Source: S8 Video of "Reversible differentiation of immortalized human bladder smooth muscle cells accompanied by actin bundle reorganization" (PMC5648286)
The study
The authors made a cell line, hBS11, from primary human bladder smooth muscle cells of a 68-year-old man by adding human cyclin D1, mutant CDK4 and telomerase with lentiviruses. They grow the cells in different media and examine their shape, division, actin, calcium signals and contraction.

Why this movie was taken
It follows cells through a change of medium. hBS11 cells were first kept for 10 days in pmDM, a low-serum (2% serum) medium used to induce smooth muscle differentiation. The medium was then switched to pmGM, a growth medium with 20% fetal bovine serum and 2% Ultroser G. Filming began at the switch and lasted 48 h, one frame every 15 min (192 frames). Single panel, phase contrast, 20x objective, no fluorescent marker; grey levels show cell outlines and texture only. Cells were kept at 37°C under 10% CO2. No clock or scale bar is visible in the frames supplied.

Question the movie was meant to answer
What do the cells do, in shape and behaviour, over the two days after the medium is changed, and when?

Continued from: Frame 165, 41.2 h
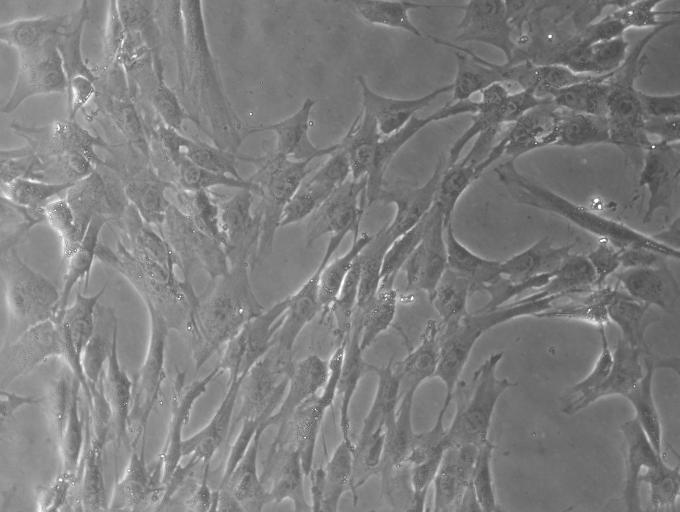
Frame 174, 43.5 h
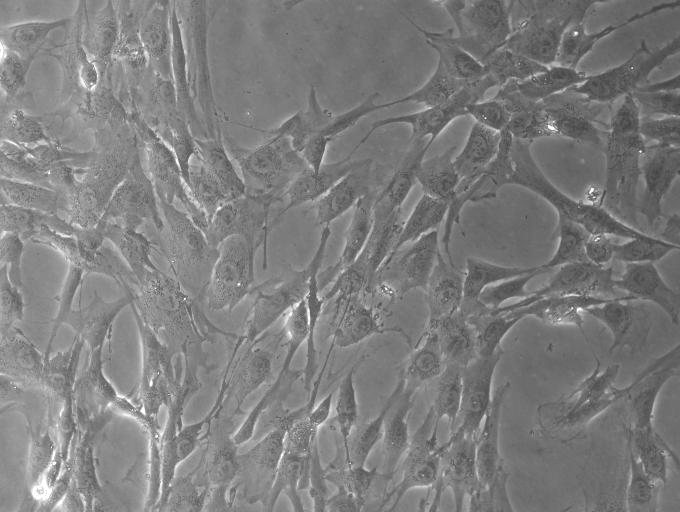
Serum-stimulated cells are still dividing nearly two days after the switch, and their daughters help stitch the loosened sheet together. At the lower left, a cell is spherical at 41.7 h, uneven and probably paired by 42.0 h, and re-spreading at 42.2 h. Its spindle-shaped neighbour is still flat at 42.2 h, a sphere trailing a thin retraction fibre at 42.7 h, two touching bodies at 43.2 h and flattened by 43.5 h, a clear division. The daughters form a narrow bridge between two cell-free spaces, probably following retained adhesions. Mid-sheet and left-edge cells also round and re-flatten, probable divisions; one rounded at the lower left corner is unresolved.

A left-hand junction cell draws in at 42.7 h, leaving a beaded process, but re-spreads by 43.2 h without clear daughters.

Migration ends in attachment elsewhere: the polarized spindle now firmly joins the right-hand strand, enclosing a rounded hole whose smooth edges suggest shared tension. The right cluster's thin link to the cell below is lost by about 42 h, probably through contractile pull.

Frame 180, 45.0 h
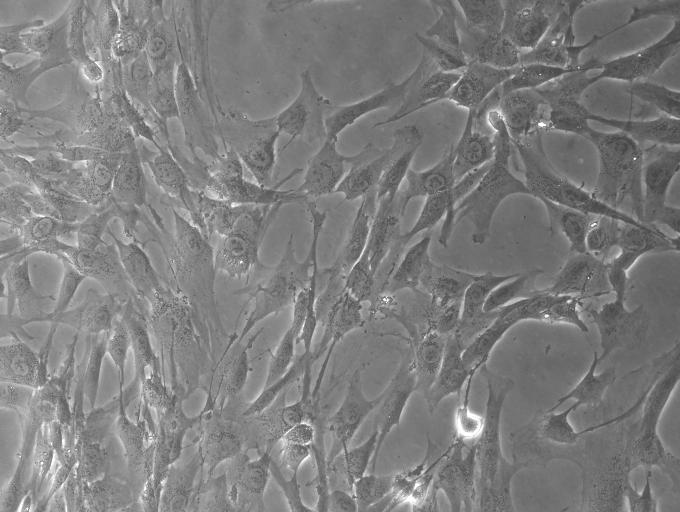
Serum-stimulated divisions and lamellar spreading are now filling gaps in the network. A right-cluster cell, flat with a visible nucleus at 44.0 h, is rounded by 44.2 h and two touching bodies by 44.7 h, a clear division; by 45.0 h it has flattened into a narrow link with the ragged-edged cell below. A central-bundle cell is spherical at 43.7-44.0 h and slender again by 44.5 h, and a lower-left cell rounds and re-flattens, both probable divisions. At 45.0 h a bottom-edge cell is re-spreading after rounding, and its neighbour is a sphere on a retained process; their outcomes are open.

Non-dividing cells also advance. One sends a ruffle-tipped lamella into the rounded hole from 43.7 h, making it heart-shaped, probably through Rac-driven actin assembly. The lower-left spaces and their bridge are largely overgrown. Below the cluster, a process re-forms the link by about 44.2 h; a fine thread visible at 43.5-43.7 h suggests that the earlier loss was incomplete or quickly repaired.

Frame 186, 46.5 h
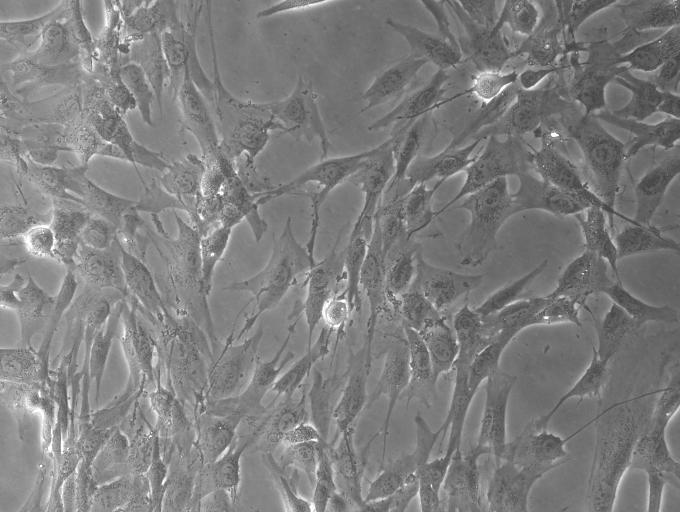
Serum-stimulated divisions remain frequent at nearly two days, and neighbouring cells can enter mitosis almost together. Two adjacent cells on the central bundle's border are flat at 45.2 h, drawing in at 45.5 h and spherical by 45.7 h. The lower one is two touching bodies at 46.0 h. Both sites are flattening by 46.2-46.5 h, leaving a knot of small cells, so the upper cell is a probable division. The bottom sphere left open at 45.0 h also divides, becoming paired at 45.2 h and flat by 45.5 h. Cells at the upper left and lower left round and re-spread, probable divisions. Left-hand, mid-sheet and upper-right cells are rounded at 46.5 h, the last still holding a long retraction fibre; their outcomes are open.

Meanwhile the tapered link from the sheet to the upper right strand parts by about 45.7 h without rounding, so the enclosed hole merges with the large bare space. A cleft also widens left of the dividing neighbours by 46.5 h. Actomyosin pull on weakened adhesions probably drives both.

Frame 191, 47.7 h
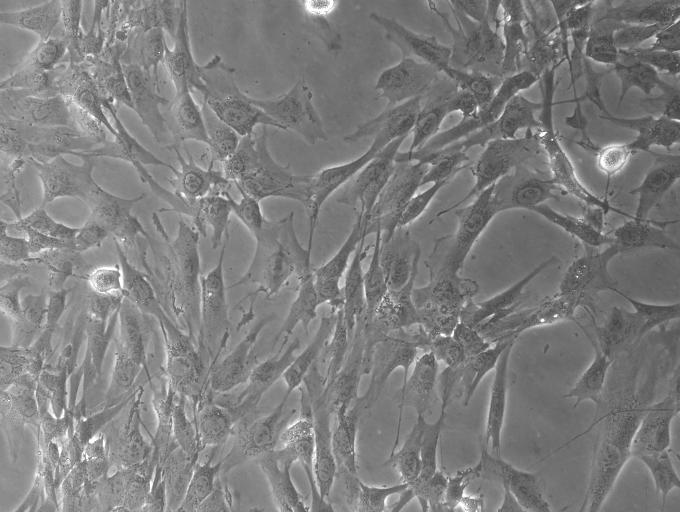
Serum-stimulated cells are still entering mitosis as the two days end. The upper-right cell left open at 46.5 h is a sphere at 46.7 h and two touching bodies at 47.0 h, and has spread by 47.2 h, a clear division. The left-hand and mid-sheet cells re-flatten by about 47.0 h, probable divisions. A bottom-edge cell rounds by 47.2 h and is re-spreading at 47.7 h.

The onset of rounding is fast: a broad cell with a distinct nucleus on the right is flat at 47.2 h, drawn in at 47.5 h and a sphere at 47.7 h. It leaves bare space around it and stays anchored by a retraction fibre. A left-hand cell and the isolated spindle at the top also round; their outcomes are open.

Non-rounded cells remodel the heart-shaped hole: the cell beside its lobe narrows into a spindle, leaving one smooth arc by about 47.2-47.5 h, probably under actomyosin tension. Lower-bundle cells withdraw too, widening clefts. Division, spreading and contractile remodelling thus continue together.

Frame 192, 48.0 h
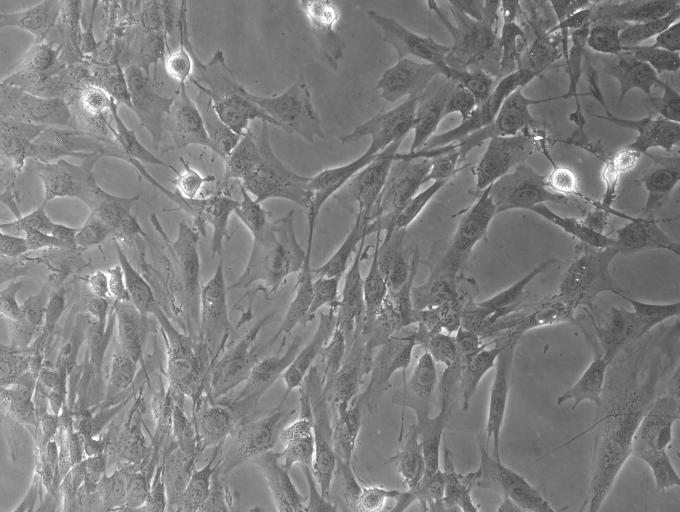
Serum-stimulated division is still in full flow as filming ends. The right-hand cell that was a sphere at 47.7 h is now two bodies, the lower one already stretching along the retained fibre. The rounded left-hand cell is also a pair, and the isolated top cell probably is. Three upper-left cells, flat or elongated 15 min ago, are now spheres, as is the right-hand strand cell, so rounding can take 15 min or less; their outcomes lie beyond the movie. The strand cell is left hanging between two thin fibres, and the vertical process above it has gone, probably withdrawn as its anchorage was lost.

Over two days in the serum-rich medium, cells thus changed their edges within hours, then loosened contacts and migrated more. The first clear divisions came at 9-10.5 h, few followed until about 25 h, and they became frequent from 28 h. Cell-free space shrank from roughly a third of the field to under a tenth. Ten days in pmDM therefore did not cause irreversible arrest in these cells, although whether they lost contractile proteins remains unseen.

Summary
Smooth muscle cells can shift between a quiescent, contractile-like form and a motile, dividing one. In general, serum factors and lipids drive this through Rac, Rho and cell-cycle signalling; here, cyclin D1 and mutant CDK4 should ease cell-cycle entry. At the switch, the cells formed long, parallel spindles with smooth, probably tensed borders. Small gaps closed by 2-3 h, edges ruffled from about 3 h, and some spindles became shorter and broader by 5-6 h. Links parted from 8-9 h, and cells migrated and exchanged neighbours at 13-18 h. No cell rounded before 8.5 h. Two clear and two probable divisions followed at 8.5-11.6 h, only about seven cells rounded up from 12 to 24 h, three did so together at 25 h, and from 28 to 36 h roughly four an hour did. The rate eased to about two an hour and rose again after 44 h. Rounding sometimes broke links, while re-spreading daughters, lamellae and probable actomyosin pull rebuilt or opened others. By the end more, mostly shorter cells filled the field: cell-free space fell from roughly a third to under a tenth. Aligned strands and concave, tensed borders remained.

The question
After the medium change, the cells remodel their edges first (2-6 h), then loosen contacts and migrate (8-18 h). A few divide early, from about 9 h, but most divisions come after 25-28 h. Comparing 0.0 h with 41.2 and 48.0 h shows the loss of many long spindles and the gain in cells; sphere-to-pair sequences at 9.3-9.5, 10.1-10.3, 22.4-22.6, 25.4-25.6, 29.9-30.2 and 37.4-37.7 h show division. The movie answers what happens and, to within 15 min per cell, when. One field, without cells kept in pmDM, cannot prove that serum caused the change, and phase contrast cannot show loss of contractile proteins.

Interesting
1. Dividing cells keep retraction fibres, and daughters spread along them. At 37.4-38.7 h this rebuilt the upper arc. In other cells, retraction fibres carry a memory of interphase shape through mitosis (PMC7614879); retained adhesions may preserve tissue architecture here too. The pattern is fairly certain, the mechanism less so. Test: image labelled integrin and actin, cut fibres by laser, and follow daughter orientation.

2. Division has an early group at 8.5-11.6 h, a sparse interval, and a much larger wave from about 28 h. Human myoblasts leaving G0 have few cells making DNA at 12 h and peak labelling at 32 h (PMC3662676), so the early cells were probably in G2 or still cycling in pmDM, and the later wave could be cells released from G1 arrest. I am fairly confident that there are two groups, less so of their origin. Test: film FUCCI and histone reporters from before the switch, with a parallel field kept in pmDM.

3. Mitoses sometimes cluster in space and time: three cells at 25 h, along the right-hand strand at 31-32 h, in adjacent cells at 45.5-46.2 h, and perhaps the upper-left spheres at 48.0 h. Shared ancestry, local tension or chance could explain this; I am unsure. Test: track lineages over many fields, compare with randomized division times, and alter tension.

